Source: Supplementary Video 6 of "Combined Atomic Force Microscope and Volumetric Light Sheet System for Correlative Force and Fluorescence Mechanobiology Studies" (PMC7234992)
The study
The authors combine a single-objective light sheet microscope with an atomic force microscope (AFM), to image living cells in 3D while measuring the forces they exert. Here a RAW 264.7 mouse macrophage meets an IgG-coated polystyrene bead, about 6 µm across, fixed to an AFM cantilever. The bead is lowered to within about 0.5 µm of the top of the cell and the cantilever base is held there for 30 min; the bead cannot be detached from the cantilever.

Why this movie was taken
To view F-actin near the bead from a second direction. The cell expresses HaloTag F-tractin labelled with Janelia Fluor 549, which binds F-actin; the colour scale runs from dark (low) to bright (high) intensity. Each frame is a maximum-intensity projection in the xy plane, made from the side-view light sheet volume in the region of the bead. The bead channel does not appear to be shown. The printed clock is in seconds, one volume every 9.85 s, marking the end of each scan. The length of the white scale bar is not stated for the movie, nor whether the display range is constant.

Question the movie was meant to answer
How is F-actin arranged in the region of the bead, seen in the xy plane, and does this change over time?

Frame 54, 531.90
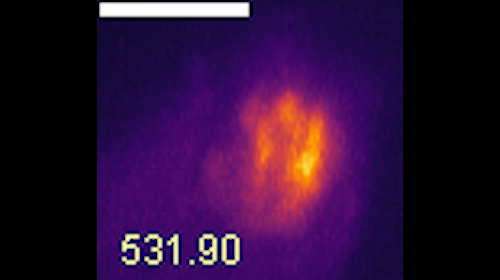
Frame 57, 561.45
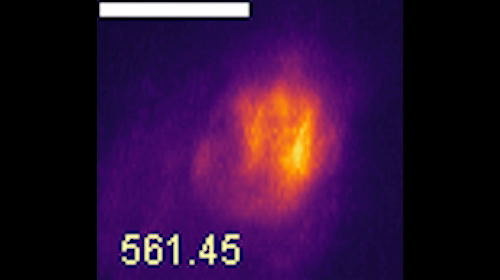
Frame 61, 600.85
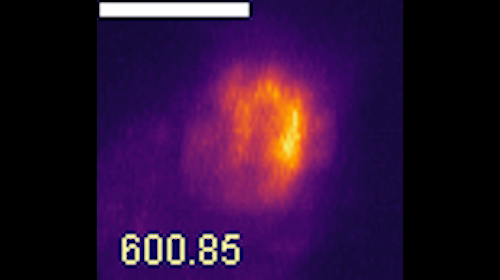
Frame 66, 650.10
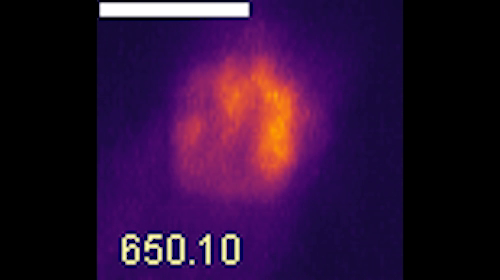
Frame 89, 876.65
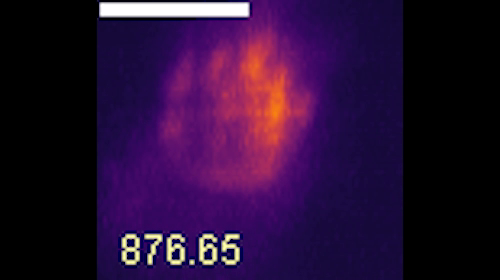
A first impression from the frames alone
Slow, roughly two-minute pulses of F-actin in one fixed sector. Seen: the dominant arm is bright near 561–601 s, recovers near 690 s, returns as a slim streak near 827–837 s, and surges again near 955–995 s, weakening between. Successive bright phases are roughly 110–150 s apart. Inference: this may be a local assembly-disassembly oscillator, such as excitable Fcγ receptor/GTPase–Arp2/3 feedback or repeated myosin compaction, running because the bead cannot be internalised. A handful of uneven peaks cannot establish a period.

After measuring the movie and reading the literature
One actin re-brightening, no demonstrated two-minute pulse
In one macrophage trying to swallow a tethered bead, the actin on one side of its cup fades and then clearly brightens once more, but this single event plus one weak bump does not make a rhythm.

A macrophage that meets an antibody-coated bead builds an F-actin cup around it. Here the bead is glued to a cantilever and cannot be carried in. The first reader saw the brightest arm of the cup dim and recover about every two minutes and suggested a local oscillator.

The deciding test, a sum over the raw 3D volume, cannot be run from a maximum projection. What can be measured supports one robust re-brightening out of four claimed bright phases, in one cell. The brightest arm pixels fall from 197 at 570-610 s to 142 at 875-905 s, rise to 180 at 955-995 s and fall to 140, with frame noise of about 4. The event survives every smoothing and appears in a fixed box; it is 22% above its flanks in one sector, 10-13% in three neighbours and near nothing in the other four. Cell body and neighbour do not follow, so laser flicker is a poor explanation.

The other phases are weaker. At 837 s the streak sharpens while the box mean barely moves. The 690 s event vanishes with mild smoothing. The first phase is the top of the initial build-up, while the cup is still travelling.

Some results go against my own reading. The side-on rendering shows a bright spot at 975 s, but the whole cup does not surge then and is brighter at 1200 s, when the arm is fading. The event may be local concentration of actin, not net assembly. One log-scale autocorrelation reaches p=0.015, at the edge of the search window, though band power shows nothing. A planted rhythm must be large to be found on the real trace, so a weak one is not excluded. The arm also shares its fluctuations with the left, top and base of the cup.

Two other cells show no two-minute rhythm (0 of 2), although only rhythms of about 1 SD or more would be found reliably. Force shows no clear lagged relation.

The source paper gives one frame of this movie, but its Fig 3d already shows uneven, sector-weighted actin brightening and fading in another cell, and Fig 4 fluctuating cup actin in a third. Actin rings on IgG surfaces with a 166 s periodicity are known, as are podosome oscillations over five to eight minutes.

I judge this irregular actin rearrangement in a tethered-bead cup, about 70% likely. Receptor feedback, myosin and the effect of trapping the bead are untested.

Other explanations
1. Two-minute excitable or myosin oscillator caused by the trapped bead. For: actin rings on IgG surfaces have a reported 166 s periodicity; log-scale autocorrelation p=0.015-0.05. Against: 1 robust repeat of 4 claimed phases, no band power, 0 of 2 other cells. There is no free-bead control in the movies opened, so the 'because it is trapped' part is untested. About 5%.

2. Redistribution, tilt or projection: actin concentrates or lines up with the viewing axis. For: at 837 s the peak rises about 20% while the fixed-box mean stays within 82-86; the streak narrows; the Video 5 cup sum does not surge at 975 s. Against for 985 s: fixed-box mean is 16% over its flanks. About 20% as the full account; likely the main cause at 837 s.

3. Laser, focus or display artefact. Against: background, body, neighbour and four of eight cup sectors do not follow. Bleaching explains a fall, not a recovery. About 5%.

4. Coupling to cup force: correlation stays within about 0.3 at all sampled lags, without a clear peak near zero. No support.

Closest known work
Nearest: PMC7234992 (source, opened), Fig 3d and Fig 4b: uneven sector-weighted actin brightening and fading in the cup of a tethered IgG bead, other cells. Left as new: only a time course for this one further cell, with one clear repeat.

PMC12111861 (opened), review: about 10% of macrophages on IgG surfaces form actin rings that expand and contract with a 166 s periodicity (Masters et al.; original not found in the open collection). Same: Fc-receptor actin and minute timescale. Differs: travelling rings with a reported period.

PMC10202956 (opened): dendritic-cell podosome actin oscillates over five to eight minutes. Differs: slower, flat substrate, spectra measured.

PMC6425032 (opened): actin waves with spatial oscillations in frustrated phagocytosis; flat substrate.

PMC8585483 (opened): dynamic actin 'teeth' in RAW cups on free deformable beads; passages read give no rhythm.

PMC13142426 (opened): stalled cups and repeated attempts in Myo1e/f-deficient RAW cells; cup extension and retraction, not brightness.

PMC9329332 (opened): structure of phagocytic podosomes, not a time course.

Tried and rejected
- Display, laser or splice artefact: rejected as the main cause.
- Rhythm in this cell: three traces, several windows, linear and log; no consistent signal, with planted controls.
- Rhythm in two other cells: none, with planted controls.
- Force as driver: no clear lagged correlation.
- Video 5 as independent confirmation of net gain: failed. It shows the 975 s spot, but the fixed-crop cup green is lower at 837 s (41, against 47 and 46 either side), and the tracked cup sum has no surge at 975 s and rises at 1200 s.
- Raw volume sum and free-bead comparison: cannot be run with this material.
- First Video 5 measurement ran out of memory and was redone.

